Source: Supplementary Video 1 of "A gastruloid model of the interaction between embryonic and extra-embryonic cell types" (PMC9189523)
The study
The authors aggregate mouse embryonic stem cells (ESCs) with extraembryonic endoderm (XEN) cells, 150 ESCs and 50 XEN cells per well, to make "XEN-enhanced gastruloids" (XEGs), and ask how the two cell types influence each other. The protocol includes a pulse of the WNT activator CHIR99021 from 48 to 72 h after seeding.

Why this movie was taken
To follow a developing XEG live. The ESCs carry mCherry-GPI, which by its GPI anchor should outline cell membranes; the XEN cells do not carry it. Left: fluorescence in greyscale, presumably mCherry-GPI. Right: transmitted light, same field. The panels are unlabelled. Confocal microscope, 20x objective, in a glass-bottom chamber. Methods give one frame every 30 min for 24 h, which fits the 49 frames. Filming started at 24 or 48 h after seeding; this movie is probably the 24 to 48 h one, but no clock is printed. No scale bar.

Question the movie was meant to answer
How do the shape and arrangement of the ESC-derived cells in the aggregate change over time, if at all?

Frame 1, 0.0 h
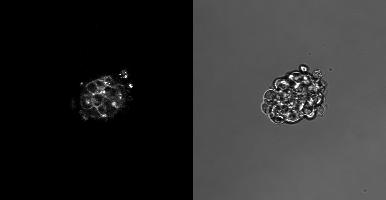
The system is a young XEN-enhanced gastruloid, in which pluripotent mouse ESCs and extraembryonic endoderm cells adhere into one three-dimensional aggregate. ESCs normally stick together through E-cadherin. In the embryo, endoderm-derived basement membrane, containing laminin, gives the neighbouring epiblast a cue to polarise and form an epithelium; XEN cells could supply a similar cue here. The movie asks whether the ESC-derived cells reorganise, probably before the CHIR pulse. mCherry-GPI marks only the ESC lineage, so XEN cells must be inferred where transmitted light shows a cell without signal.

At the start, the cells have cohered but the aggregate looks loosely compacted, with individual rounded cells bulging from its surface. Inside, ESC membranes meet in an irregular mesh around dark cell bodies, and I see no radial alignment, rosette or convincing lumen. Bright spots at contacts and within cells could be overlapping membrane, internalised GPI-anchored protein or debris. Several rounded cells along one edge carry little or no mCherry, making them XEN candidates, though labelled cells outside the confocal plane would look similar. Just outside the opposite edge, granular, mCherry-bright bodies are probably dying or shed ESCs. This is the disordered baseline against which any epithelial arrangement can be judged.

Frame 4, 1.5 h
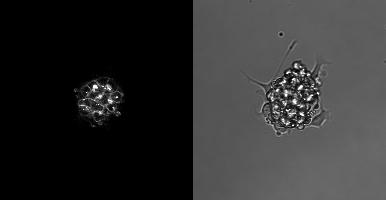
Cells at the aggregate's surface are beginning to spread outward, probably gripping the glass through integrins and pushing out actin-driven protrusions. Short processes appear by 0.5 h, then lengthen into thin, tapered arms by 1 h. By 1.5 h they emerge from several sides, some with broader, flattened bases. They have no matching mCherry-GPI signal, and the first arise near the poorly labelled cells noted earlier, which strengthens the case that these are XEN cells. XEN cells in culture are either rounded and refractile or more stellate (PMC5171707). Still, an ESC process lying on the glass below the confocal plane would also look unlabelled.

The ESCs stay together in a compact mass, consistent with strong cell-cell adhesion. Their membrane mesh differs from frame to frame, with more complete outlines and bright foci at contacts, but rotation or a focal shift could explain much of this. No rosette or convincing lumen has formed. The bright bodies outside leave the mCherry section by 1 h, but granular bodies still sit at the upper margin in transmitted light, so a change of focus is as likely as shedding.

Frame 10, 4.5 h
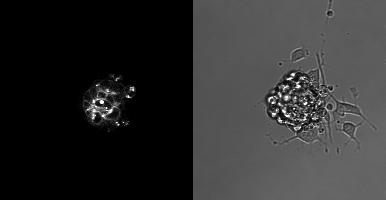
The aggregate is now losing cells to the glass: the arms seen earlier belong to whole cells that crawl out. From 2 h, flattened, stellate cells stand beside the mass, mostly along one flank, and by 3 to 3.5 h one has become spindle-shaped and is moving rapidly away, with a long, thin strand behind it. Their bodies show no matching mCherry-GPI. This and their shape strengthen the XEN reading, although the confocal plane may still miss cells on the glass. Probably integrin grip on the glass is outcompeting their adhesion to ESCs.

The ESCs remain together, and the mass ends rounder than at 1.5 h, consistent with cohesion and cortical tension minimising its surface. Curved membranes enclose some large dark profiles, but these change between frames, and the one at 4.5 h contains a bright body, so a dying or engulfed cell is as plausible as a lumen. I see no stable rosette. mCherry-bright, granular bodies at the margin are probably ESCs or fragments being shed.

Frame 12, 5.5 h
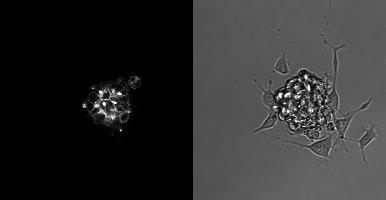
Unlabelled cells are now leaving around most of the aggregate, including the flank that had few emigrants. Fine processes there at 5 h give way to two spread cell bodies by 5.5 h, which suggests the same sequence as before: protrude, grip the glass, then pull the body out. Their paths are not simply outward: a cell lies against the top of the mass at 5 h, and one stands clear again by 5.5 h, possibly the same one. Another cell beside the mass sends out a long arm with a forked tip, probably exploring for adhesion.

A rounded, granular cell at the margin does carry mCherry-GPI in outline, so it is an ESC, perhaps shed or dying. Its contrast with the flat, unlabelled cells supports the XEN reading, though focal depth remains a caveat.

Within the mass, the enclosed profile with a bright body is indistinct at 5 h, and at 5.5 h a smaller, polygonal profile near the centre holds a bright body. A dying or engulfed cell, or internalised membrane, explains this better than a stable lumen. Some ESC contacts now look straighter and meet in a polygonal mesh, consistent with tight packing, but a shift in optical section could also produce this. There is still no rosette.

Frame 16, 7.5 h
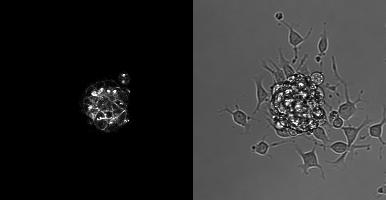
The unlabelled cells are still leaving, and their number on the glass is probably also growing by division. A flat cell below the mass gives way by 6 h to a large, smooth sphere without mCherry-GPI. It persists at 6.5 h, and by 7 h two spread cells lie there instead. This fits mitotic rounding, when cells loosen their grip and raise cortical tension, then respreading of daughters, although I see no cleavage furrow and a neighbour could have crawled in. Emigration also comes in bursts: between 7 and 7.5 h a fan of tapered cells and processes emerges along a nearly bare upper-left flank. A loose, dark sphere, probably apoptotic, lies above the mass at 7 h, and by 7.5 h an emigrant's process touches it.

The ESCs stay cohesive as this happens. The rounded marginal ESC loses its membrane outline at 6 h and shows only mCherry spots to 7.5 h, yet it remains an intact, granular sphere in transmitted light. The confocal plane has probably crossed it at another depth, so this is not evidence of membrane loss. Within the mass, large ring-shaped outlines shift between frames, and by 7.5 h several contacts align into a straight line, possibly under tension. Changing optical section could explain both, and no stable rosette or lumen is evident.

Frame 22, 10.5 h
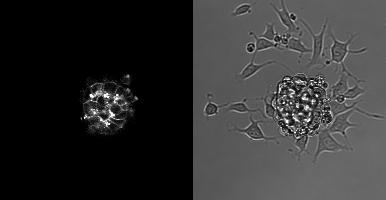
The ESCs now give the first hint of radial order. From 8 h, membranes near the edge run inward like spokes, and by 8.5 h they outline elongated, wedge-shaped cells along one flank. The pattern weakens between frames, but at 10.5 h a partial outer row of cells surrounds a broken ring of mCherry-bright foci. Foci beneath the upper edge keep their place through most of the interval, so the mass is turning little. This could be early epithelial polarisation, since GPI-anchored proteins are sorted apically in many epithelia; tight packing or trapped debris could look similar. The ESC section has also grown by about a quarter since 7.5 h, through cell growth and division or because the plane now cuts nearer the widest level. I would not call any dark profile a lumen.

Unlabelled cells keep leaving, and about eighteen stand on the glass by 10.5 h. A sphere beside the mass at 8 h has a dark band across its middle, which fits a metaphase plate or early furrow; at 8.5 h two small, touching spheres lie at the mass's edge and two cells lie below, so I cannot assign its daughters. From 8.5 h dark spheres, probably apoptotic bodies, collect between emigrants above the mass and stay in contact with them. The rounded marginal ESC keeps its outline to 8.5 h, then breaks into bright remnants by 9 h, consistent with death.

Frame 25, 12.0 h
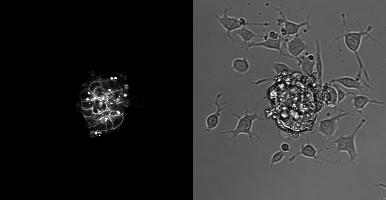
The ESCs are probably organising into several local epithelial-like clusters. The single broken ring of bright foci seen at 10.5 h is not kept: by 11.5 h mCherry-GPI gathers along a short line near the lower flank, and at 12 h elongated, wedge-shaped cells there fan out from a bright focus. This half-rosette is the clearest radial order so far. Apical constriction or membrane sorting around a shared apical point would explain it, perhaps aided by XEN-derived matrix, but this marker cannot show polarity. Elsewhere, rounded outlines still rearrange, and the dark slit above the fan at 11.5 h does not persist as a recognisable lumen. Changing focus remains possible.

The unlabelled cells continue to disperse: one attached beneath the mass at 10.5 h stands clear by 11.5 h. A long spindle cell at the upper left gives way to a rounded one at 12 h, perhaps entering mitosis or simply retracting. Compact, bright marginal bodies suggest that some ESCs are still being shed or dying.

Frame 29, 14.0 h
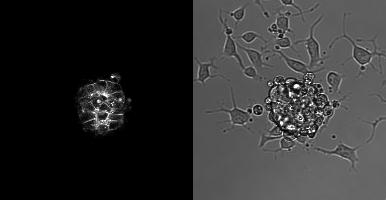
The ESCs now hold a radial arrangement long enough to suggest real epithelial organisation. The lower focus of mCherry-GPI seen at 12 h tightens by 12.5 h, when radially directed membranes are the clearest so far, and membranes still converge on it at 13 and 13.5 h. This persistence makes a passing change of focus a weaker explanation. Shared apical constriction, as in epiblast rosettes (PMC3991392), could hold the cells' tips together, though apical identity remains untested.

By 14 h that focus has opened into two bright contacts flanking a dark profile, which could be a cell wedged between neighbours, a shifted section or an early lumen. Above it, elongated cells line a smoother edge and their membranes run toward a second bright region, supporting several local clusters.

Unlabelled cells clear the right flank while others emerge below. Some of those left behind are probably dying: at the right margin, a rounded, unlabelled cell with a granular core at 12 h gives way to a granular cell at 12.5 to 13 h and a few dark spheres by 13.5 h, and a granular sphere without mCherry lies outside the left flank. At the upper margin, a rounded ESC bulges out from 12.5 h and turns granular, probably being shed.

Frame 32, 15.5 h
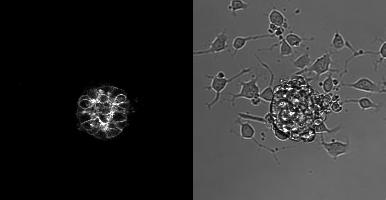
The ESCs are extending their radial order from local clusters to much of the section. Elongated cells line both flanks and the lower edge, and their inner ends meet mCherry-bright contacts that by 15.5 h form a broken, V-shaped boundary around the centre. The interior is now about twice as bright as the outer layer, up from about 1.3 times at the start. Shared apical tension and membrane sorting could produce this, but the core still contains weak membrane outlines, so it looks more like cells and trapped material than an open lumen. The dark profile seen at 14 h keeps changing shape, which weakens the early-lumen reading. At 15.5 h, round outlines appear in the outer layer; these could be ESCs rounding for mitosis or wedge-shaped cells cut crosswise.

The unlabelled cells now give their best evidence of division: two small, touching spheres sit above the mass at 15 h where spread cells lay before, and only spread cells remain there by 15.5 h. Others are dying. The granular sphere beside the left flank is replaced by a cluster of fragments against a neighbouring cell by 14.5 h, and a cluster of dark, unlabelled spheres builds up on the right margin from 14.5 to 15.5 h. The bulging upper ESC is gone by 14.5 h.

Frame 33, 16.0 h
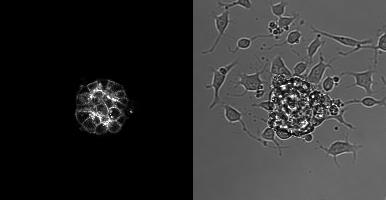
The ESCs keep an outer layer of cells around an mCherry-bright inner boundary, but that boundary is still being remodelled. The V-shaped contact line of 15.5 h is replaced by bright segments above and below the core, while wedge-shaped and rounded cells still abut the lower one. Membranes now outline several cells in the core, including a long, thin contact running through it, so this section shows a cell-filled centre rather than an open lumen. Between epithelial-like layers, such cells might later be rearranged or cleared, but that is a guess.

The rounded outer outlines of 15.5 h are gone, as expected if mitotic ESCs had divided, though I see no clear daughter pairs and a shifted section could explain it. A new round, dark profile at the right flank holds small bright bodies; it could be a rounded cell, a vacuole or a small cavity.

Unlabelled cells keep changing shape and position on the glass, and a broad one now spreads against the upper margin.

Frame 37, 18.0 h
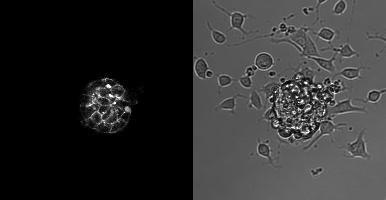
The ESCs remain one cohesive mass, but the inner mCherry-bright boundary of 16 h does not hold. It fragments by 16.5 h. At 17 h cells with inward-running membranes line a smooth rim, most clearly as narrow spokes on the right flank, yet by 18 h the section is mostly a polygonal mesh with scattered bright foci. The brightness of the interior relative to the outer layer falls steadily, from about 2 at 16 h to 1.4 at 18 h. The section turns by no more than about 6° between frames, so in-plane rotation does not explain this. A slow tilt or focal drift could hide the order, but neighbour exchange or division could truly loosen it. The dark right-flank profile is not kept, arguing against a stable cavity. A compact, bright body at that edge at 18 h may be a dying ESC.

Among the unlabelled, probably XEN cells, a stellate cell upper left of the mass draws in its arms by 17.5 h and is a smooth sphere at 18 h, as in mitotic rounding. Another sphere left of the mass at 17.5 h gives way to spread cells, possibly daughters. Dark, unlabelled spheres still cling to the right margin, so death continues alongside division.

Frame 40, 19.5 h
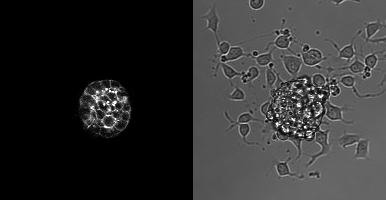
The unlabelled, probably XEN, cells are dividing on the glass, so their growing number, now close to thirty, is not due to emigration alone. An isolated stellate cell at the lower right becomes a smooth sphere at 19 h, and two adjacent spread cells occupy its place at 19.5 h: mitotic rounding, then respreading. The sphere seen at 18 h is likewise replaced by two spread cells flanking its site at 18.5 h. Other cells still extend from beneath the mass, so emigration continues too.

The ESCs again show an outer layer around a compact core. A bright inner arc returns at 18.5 h, and by 19.5 h short membranes span from a smooth rim to a partial ring of mCherry-bright foci along the top and right. Most strong contacts in the outer zone run around the core, so this is a layer more than a rosette, and the interior is still only about 1.6 times as bright as the outer layer. The bright right-flank body stays near its place to 19 h and the section hardly turns. Slow tilt or focal drift and real remodelling therefore remain open, but in-plane rotation does not. Smaller polygonal cells still fill the core. A round profile with a bright border near the lower edge could be a rounded cell or a small lumen; one frame cannot decide.

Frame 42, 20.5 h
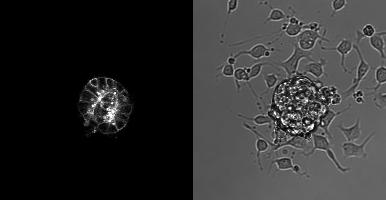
The ESCs now form the most complete epithelial-like layer so far. At 20 h, membranes on the left flank converge on a bright inner focus, and by 20.5 h elongated cells line the top, left, right and lower edges, their inner ends meeting two mCherry-bright bands around the core. The interior is now nearly three times as bright as the outer layer, the strongest inward concentration yet. Shared apical tension or membrane sorting could produce the bands, but polarity remains untested. The core shows fainter, speckled outlines, perhaps degrading cells or trapped membrane, and is not clearly an open lumen. The round profile of 19.5 h is gone by 20 h, which weakens its reading as a lumen.

The layer is interrupted at the lower left, where mCherry-bright fragments lie outside, probably shed ESC material. The granular cluster that has clung to the right side for hours now lies at the upper right margin; it has no matching mCherry, so it is probably dying XEN cells. On the glass, a dark, granular cell with processes at 20 h is replaced by a dark, lumpy sphere, fitting death better than mitosis. Above the mass, a rounded, unlabelled cell with dark spheres at its border holds a bright inclusion at both 20 and 20.5 h, which could be engulfed debris or a vacuole.

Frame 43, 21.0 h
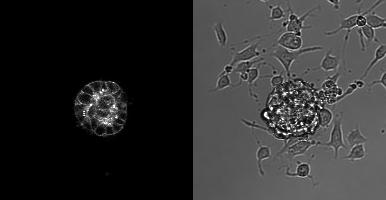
The ESCs keep their epithelial-like layer, which supports a real radial architecture, although a change in section between frames remains possible. The two mCherry-bright bands of 20.5 h now form a broken ring around the core, and outer cells reach from it to a smooth rim around most of the mass. The lower-left gap looks narrower, though cells there stay dim. Some outer cells, especially at the upper left, look broader and rounder; they may be rounding for mitosis or be cut crosswise. Curved membranes enclose dark profiles in the core, which fits cells better than one open lumen. The evenly stacked spots on the left flank are probably an imaging artefact.

Outside, the granular upper-right cluster persists and a spindle-shaped unlabelled cell extends beside it. A dark, lumpy sphere also remains among spread cells at the far upper right, consistent with death, while small, dark bodies cling to several neighbours, perhaps apoptotic debris being taken up.

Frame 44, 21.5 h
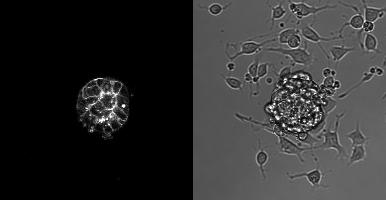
The ESCs' inner boundary is now sharper and more continuous. The scattered mCherry-bright foci of 21 h are replaced by a nearly unbroken line of straight contacts along the top and right of the core, with a branch toward the left flank. Narrow, elongated cells meet it on the lower right. Tension along a shared interface could straighten the contacts in this way, but a better-aligned section would also sharpen them. Thin membranes still divide the dark core into compartments, favouring packed cells over one open lumen, although small cavities cannot be excluded.

The layer remains uneven. The lower left has only fragmentary signal, and a rounded, mCherry-outlined ESC bulges from the lower edge, perhaps being extruded. A compact bright body in the right flank could be a dying ESC or internalised membrane.

Outside, the granular upper-right cluster loosens into separate dark spheres, favouring death and fragmentation. Above the mass, the unlabelled cell that held a bright inclusion at 20 to 21 h now shows a round, sharply bordered body within or over it. A large engulfed particle or vacuole explains this better than division, because the inclusion was there before and the cell did not first round up into a smooth sphere.

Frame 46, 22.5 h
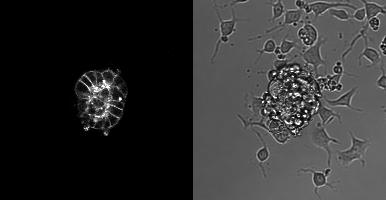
The ESCs are now most clearly columnar, as in a young epithelium. The sharp inner line of 21.5 h breaks into foci by 22 h, with wedge-shaped cells converging on them at the upper left and lower right. By 22.5 h tall, narrow cells stand side by side there, spanning from a smooth rim to mCherry-bright inner bands. Radially directed membranes now clearly predominate in the outer layer, and the interior is about 2.4 times as bright. Tight lateral adhesion and tension at the inner ends could produce this shape. A compact bright body stays in the right flank throughout and the section turns by only about 6° per frame, arguing against large rotation, though smaller focal shifts remain possible. Membranes still divide the core, so I see no open lumen.

The bulging lower ESC is replaced by a compact bright body outside the rim, fitting extrusion or death. At the lower left, large, granular, mostly unlabelled bodies now press against the mass, perhaps XEN cells emerging or returning.

The unlabelled cell above the mass now contains several bright-and-dark vesicles. This fits uptake and breakdown of dead material; degeneration of the cell itself is the main alternative.

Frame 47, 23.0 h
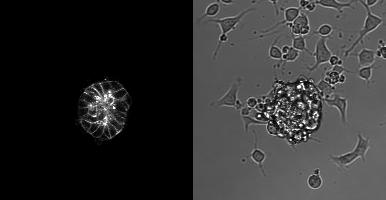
The ESCs now come closest to a whole-aggregate rosette. Narrow, wedge-shaped cells line most of a rounder rim, including the lower left, where signal was fragmentary at 22.5 h. Many of their membranes converge on mCherry-bright foci near the centre, and the compartmented core gives way to a small, speckled one. Both the radial direction of the outer membranes and the inward concentration of mCherry, about 2.8-fold, reach their highest values so far. Shared apical constriction could draw the inner ends together, as in epiblast rosettes, where round cells become wedge-shaped with their thin ends clustered (PMC3991392). The mass has also shifted and turned by roughly 12°. That turn alone cannot make mesh into spokes, so the sudden completeness probably owes something to a new depth or tilt of section. No open lumen is evident, and polarity remains untested.

The bright ESC bodies below the rim are gone from the section, consistent with shedding or a change of depth. Small spheres and spread, unlabelled cells now extend from the left flank, probably XEN cells emerging alongside debris. Below the mass, a stellate cell has become a smooth sphere, fitting mitotic rounding.

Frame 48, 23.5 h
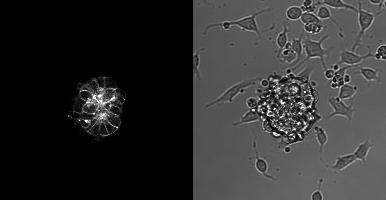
The ESCs keep their radial architecture, but only part of it appears as an orderly layer. Along the lower edge, the fan of tall, wedge-shaped cells persists from 23 h and still converges on an mCherry-bright focus, consistent with a stable shared contact, perhaps held by apical constriction. Elsewhere, large rounded outlines replace many of the narrow spokes and bulge like petals around a bright, branching centre. The inward concentration of mCherry barely changes, at about 2.6-fold, so the arrangement around the centre is kept while the outlines differ. Some ESCs may be rounding for mitosis, yet so many changing together makes tilt or a new section likelier, especially as the mass has shifted again. The centre has converging membranes and no clear lumen.

On the left flank, mCherry-bright spots appear at and beyond the rim, close to a spread, unlabelled cell: probably shed ESC fragments, possibly being taken up. A spindle-shaped, unlabelled cell now stands just clear of the lower right, consistent with continued emigration. The smooth sphere below is replaced by one cell with a process at the field's edge, so its division cannot be confirmed.

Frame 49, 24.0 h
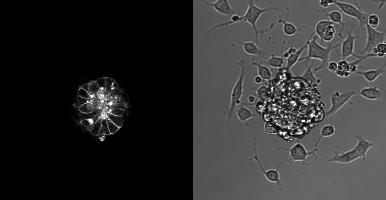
The ESCs end the movie with radial, epithelial-like organisation around most of the section. The rounded, petal-like outlines of 23.5 h give way to narrower, wedge-shaped cells on the left and upper rim, while the lower fan still converges on its mCherry-bright focus. This quick return favours a change of section over mass mitotic rounding. Their inner ends meet several scattered foci, not one shared point, and the right flank is dimmer. The speckled core shows no open lumen. Compared with the disordered mesh at 0 h, the ESCs have become rosette-like: the interior is now about 2.6 times as bright as the outer layer, against about 1.3 at the start, and the ESC section covers about one and a half times its early area. XEN-derived matrix could have helped, since basement membrane is what triggers rosettes in the epiblast (PMC3991392), but without an ESC-only control this movie cannot show that.

An mCherry-bright body protrudes from the lower rim, probably an ESC being extruded or dying. Several small, unlabelled cells now crowd the upper margin and another lies below, either newly emerged or arriving from nearby, as probable XEN cells remain motile. The vesicle-filled unlabelled cell now curves around a lumpy, dark-and-bright body, as an engulfing cell would, although this could also be degeneration.

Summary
Two lineages that began in one loose aggregate separated by behaviour. At 0 h the ESCs formed an irregular membrane mesh. From 0.5 to 1.5 h unlabelled cells, probably XEN, extended processes, and from 2 h whole cells crawled onto the glass, probably by integrin grip. About eight stood there at 5.5 h, eighteen at 10.5 h and nearly thirty at 19.5 h. Some divided, best seen when a stellate cell rounded at 19 h and two spread cells replaced it at 19.5 h. Others probably died, leaving dark spheres among the emigrants from 8.5 h and a lasting granular cluster on the right margin from about 14 h.

The ESCs stayed cohesive, presumably through E-cadherin, and their section grew about 1.5-fold in area, although changes in the level cut may contribute. Radial order first appeared at 8 to 10.5 h, and local fans converged on bright mCherry-GPI foci at 12 to 14 h. An outer layer around a cell-filled core was clear at 15.5 to 16 h, weakened to 18.5 h and was fullest at 20.5 to 21.5 h. Tall, wedge-shaped cells dominated from 22.5 to 24 h. Shared apical tension could shape them, perhaps aided by XEN-derived matrix, but neither was tested. Bright marginal bodies suggest that some ESCs were shed or died.

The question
The movie answers it partly. The ESC-derived cells change from rounded or polygonal cells in a disordered mesh (0 h) to elongated, wedge-shaped cells arranged radially (22.5 to 24 h). mCherry-GPI also shifts inward: the interior is about 1.3 times as bright as the outer layer at the start, 2 times at 12 to 16 h, 1.2 to 1.4 times at 18 to 18.5 h, and 2.4 to 2.8 times at the end. The final state is rosette-like with several foci, not one proven rosette, and I saw no stable lumen. After 5 h the section usually turned by 12° or less between frames, apart from one poor match at 11.5 to 12 h, so in-plane rotation does not explain the reversals. Tilt or focal drift may, but the slow loss and return around 18 h could also be real remodelling. In the embryo, round epiblast cells become a rosette of wedge-shaped cells in response to basement membrane (PMC3991392), so the final shape fits that programme. One aggregate without an ESC-only control cannot show that XEN cells caused it.

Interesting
1. Unlabelled cells leave while ESCs stay together. This could reflect stronger XEN grip on glass than on ESCs, and would change the lineage ratio during imaging. A larger, already organised aggregate in the companion membrane movie also begins almost without emigrants and then sheds unlabelled cells onto the glass, which points to contact with glass as the trigger. I am confident of the exit, fairly confident of XEN identity. Label XEN cells, count both lineages, and compare non-adhesive with laminin-coated wells.

2. mCherry-GPI concentrates where the ESCs' inner ends meet, without an evident lumen. These sites could be early apical domains, with local foci later joining. I am confident of the inward enrichment, but unsure of polarity or joining, since denser membrane or trapped debris could contribute. Stain for aPKC, ZO-1, podocalyxin and laminin in three dimensions, and inhibit ROCK or block integrin β1, with ESC-only controls.

3. Probable XEN cells may clear their dead. Dark spheres stay in contact with emigrants for hours from 8.5 h without obvious loss, so contact alone is not uptake. One unlabelled cell, however, holds an inclusion from about 19.5 h, fills with vesicles by 22 to 22.5 h and curves around a lumpy body at 24 h. Mouse blastocyst cells do engulf apoptotic neighbours (PMC8085119). Confidence is low to moderate, because degeneration could look alike. Combine labelled XEN cells with annexin V and a pH-sensitive dye, then block phagocytosis.

